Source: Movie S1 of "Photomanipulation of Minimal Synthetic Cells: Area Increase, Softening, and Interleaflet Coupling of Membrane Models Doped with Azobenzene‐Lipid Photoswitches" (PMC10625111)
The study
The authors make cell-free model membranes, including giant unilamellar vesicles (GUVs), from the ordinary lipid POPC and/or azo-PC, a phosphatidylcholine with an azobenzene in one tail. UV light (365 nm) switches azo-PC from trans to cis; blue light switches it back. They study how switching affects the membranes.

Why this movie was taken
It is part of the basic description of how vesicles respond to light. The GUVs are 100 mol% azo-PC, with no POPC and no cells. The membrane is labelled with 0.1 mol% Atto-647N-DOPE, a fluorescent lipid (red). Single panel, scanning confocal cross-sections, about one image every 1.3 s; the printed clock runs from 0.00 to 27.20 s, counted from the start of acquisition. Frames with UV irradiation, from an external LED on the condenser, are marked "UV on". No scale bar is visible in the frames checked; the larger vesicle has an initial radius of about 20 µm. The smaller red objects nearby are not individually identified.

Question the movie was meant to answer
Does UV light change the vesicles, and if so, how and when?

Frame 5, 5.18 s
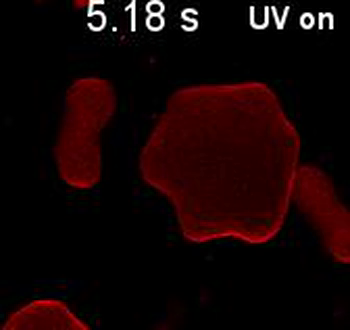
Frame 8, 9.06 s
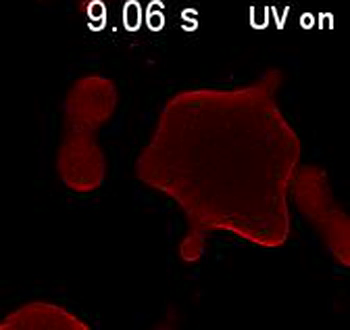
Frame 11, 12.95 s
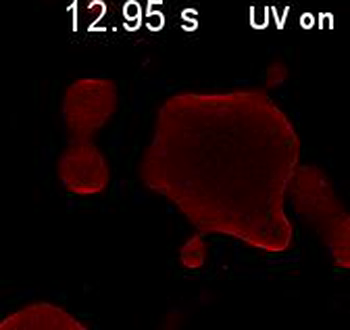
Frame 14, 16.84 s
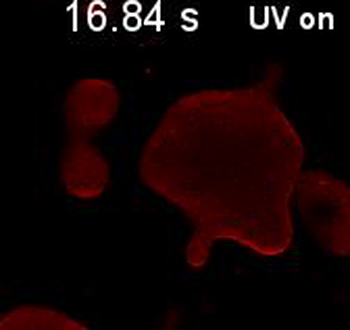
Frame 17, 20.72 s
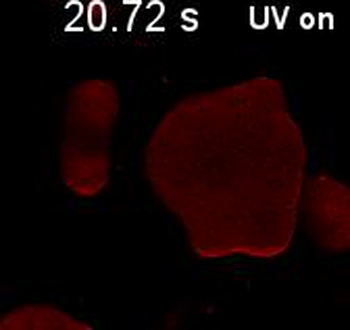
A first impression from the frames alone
Outward buds nearly close their necks, then reopen and are reabsorbed while UV stays on. Seen: lobes sharpen from frame 6, become buds by frames 8-10 with very thin or invisible necks, then the lower-left neck widens from about frame 11 and the upper-right stalk reappears by about frame 14; both are blunt corners by frame 17. Nothing marked in the light changes. Inference: what favours budding is transient, for example unequal leaflet switching, fast area growth producing buckles before they can coarsen, or a solute or membrane-leak effect. Slow phospholipid flip-flop does not readily explain reversal in about 10 s, and a fixed curvature preference should not reverse by itself. It recurs in a related azo-PC movie according to the notes, but the mechanism is open.

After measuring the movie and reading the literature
UV-made vesicle buds come and go
Under steady UV light, membrane bubbles made with a light-switchable lipid push out small buds on thin necks and swallow them again within about 15 seconds, which the source paper already reports, though I found no explanation in it of why the buds disappear.

The cause of bud retraction cannot be tested here: no movie records leaflet composition, cis fraction, UV output or depth. What can be tested is the event, and it is real.

One giant vesicle of pure azo-PC is round before UV, becomes polygonal within seconds, puts out two necked buds and takes both back while frames are still marked 'UV on'. The lower-left bud grows from 127 to 848 pixels and is gone by frame 16; the upper-right follows. Necks are thinnest at about frames 9-10 and 11-12, then widen. A faint link persists, so pinching off is not shown. Solidity falls from 0.97 to below 0.80 and returns to 0.98.

It is not a focus trick. In Movie S2, phase contrast of a dye-free 50% vesicle, 4 of 4 buds form and retract by about 12 s. In S3, 2 of 2 vesicles form and lose lobes, but neither closes a neck. The one POPC vesicle does nothing. S6 has an electric field. In S8, with azo-PC added from outside, tubes remain after 15 s of UV, though fewer are visible and focus drifts.

Why do buds go? The new area is not lost: projected area ends higher in 4 of 4 vesicles, by about 16-31%, so back-switching does not explain it. Gross leakage is neither shown nor excluded; the contrast test is weak. I lean, at about 45%, to a temporary excess of preferred leaflet area difference. Expansion and thinning of both leaflets, on the paper's numbers, would raise it about 1.4-fold. Only about one lipid in ten thousand need cross to relax it, so flip-flop cannot be dismissed on speed alone; yet my estimate for hour-scale flip-flop is about 100 s, too slow by itself. Close behind, at about 38%, is coarsening of quickly made buckles with gravity flattening a softened membrane. S3 without closed necks and the one-by-one retraction in S2 favour that rival. The data do not decide.

The finding is not new. The Fig 1 caption reports 'outward budding and bud re-adsorption over time' for this condition, and Figs S1, 2C and S2 show related cases. I found no mechanism for re-adsorption in the passages read. The nearest other paper opened, PMC6096984, reverses buds with blue light instead.

One weak lead remains. Both small neighbours end with a bright centre, preceded by a clear dark centre in only one. This may be inward dimpling or a disc moving through focus; large vesicles do not show it. Z-stacks would decide. Slow UV ramps would help separate the two main mechanisms.

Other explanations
1. Kinetic buckling and coarsening of rapidly made area, with softening so that gravity flattens the vesicle (about 38%). For: lobes merge into fewer and larger ones in S2 and S3; 0 of 2 S3 vesicles needs a closed neck; the paper reports softening and flattening by gravity. Against: thin-necked buds last about 4-8 s here and in S2, while AC-driven responses at 10-25 mol% have a 525 ms time constant; slow necks may still explain this. Fig 2C and Fig S2B show slow, stepwise elongation at 50% and 100% azo-PC, compatible with both explanations.
2. Leak, pores or volume change (about 8%). Inside-outside phase contrast in S2 stays at about 3-5 grey levels through retraction, then rises to 8 late; S3 falls from about 3 to between -4 and 0 while lobed, then rises to 5-7. This is not a calibrated solute measure and changes with shape, so leak is not excluded.
3. Unequal switching of the leaflets by absorption (about 3%). One bilayer absorbs almost nothing (established knowledge); buds appear on several sides.
4. Photo-oxidation (about 4%). The paper suspects it only at 15-20 min exposure; unlabelled S2/S3 vesicles behave alike. UV dose was not compared.
5. Focus or tilt artefact for the whole event (about 1%). Both buds widen back into the body and wide-field S2 repeats it.
6. UV dose falling or back-switching by imaging light (about 1%). S1 imaging is 633 nm and the area does not return.

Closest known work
Nearest: PMC10625111 (source, opened) reports the same event in the same system; what is left is only the cause.
PMC6096984 (opened, passages): UV makes out-buds with water-soluble F-azo; they are reabsorbed under blue light, not under continuing UV. Budding assigned to area increase plus local and non-local curvature. Flip-flop of F-azo put at 1 s to 60 min, possibly 1-10 s, from a 45-49 kJ/mol barrier, close to the 47-50 kJ/mol the source equates with an hour.
PMC9780837 (opened, passages): another photoswitch in POPC; buds and pearls under UV, shape regained when UV stops; area-difference elasticity invoked.
PMC9536078 (opened, passages): dazo-PC doped GUVs bud under 32 s UV-A and recover with green light.
PMC9221121 (opened, passages): budding mentioned only as a reason to apply a field.
PMC11187966 (abstract only): UV excess area in nanotubes, condensate uptake reverted by blue light.
Pernpeintner 2017 (photolipid vesicle shape transitions) was not found in the search and not read.

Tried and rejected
Simple thresholding merged the large vesicle with its right neighbour; watershed still leaks in f5-12, so area claims use other frames. The first S2 segmentation failed in some budded frames; a repeat mostly worked but failed at 8.1 s and was poor at 7.2 s. The first left-vesicle script failed and was rerun. Interior contrast as a leak test was inconclusive. S8 as proof that built-in asymmetry keeps tubes was weakened on a second look: tubes are still present at 48.9 s but fewer are visible and focus drifts. Absorption imbalance, focus tilt and UV dimming were judged unlikely, not excluded by measurement. S5 and S7 were not opened.

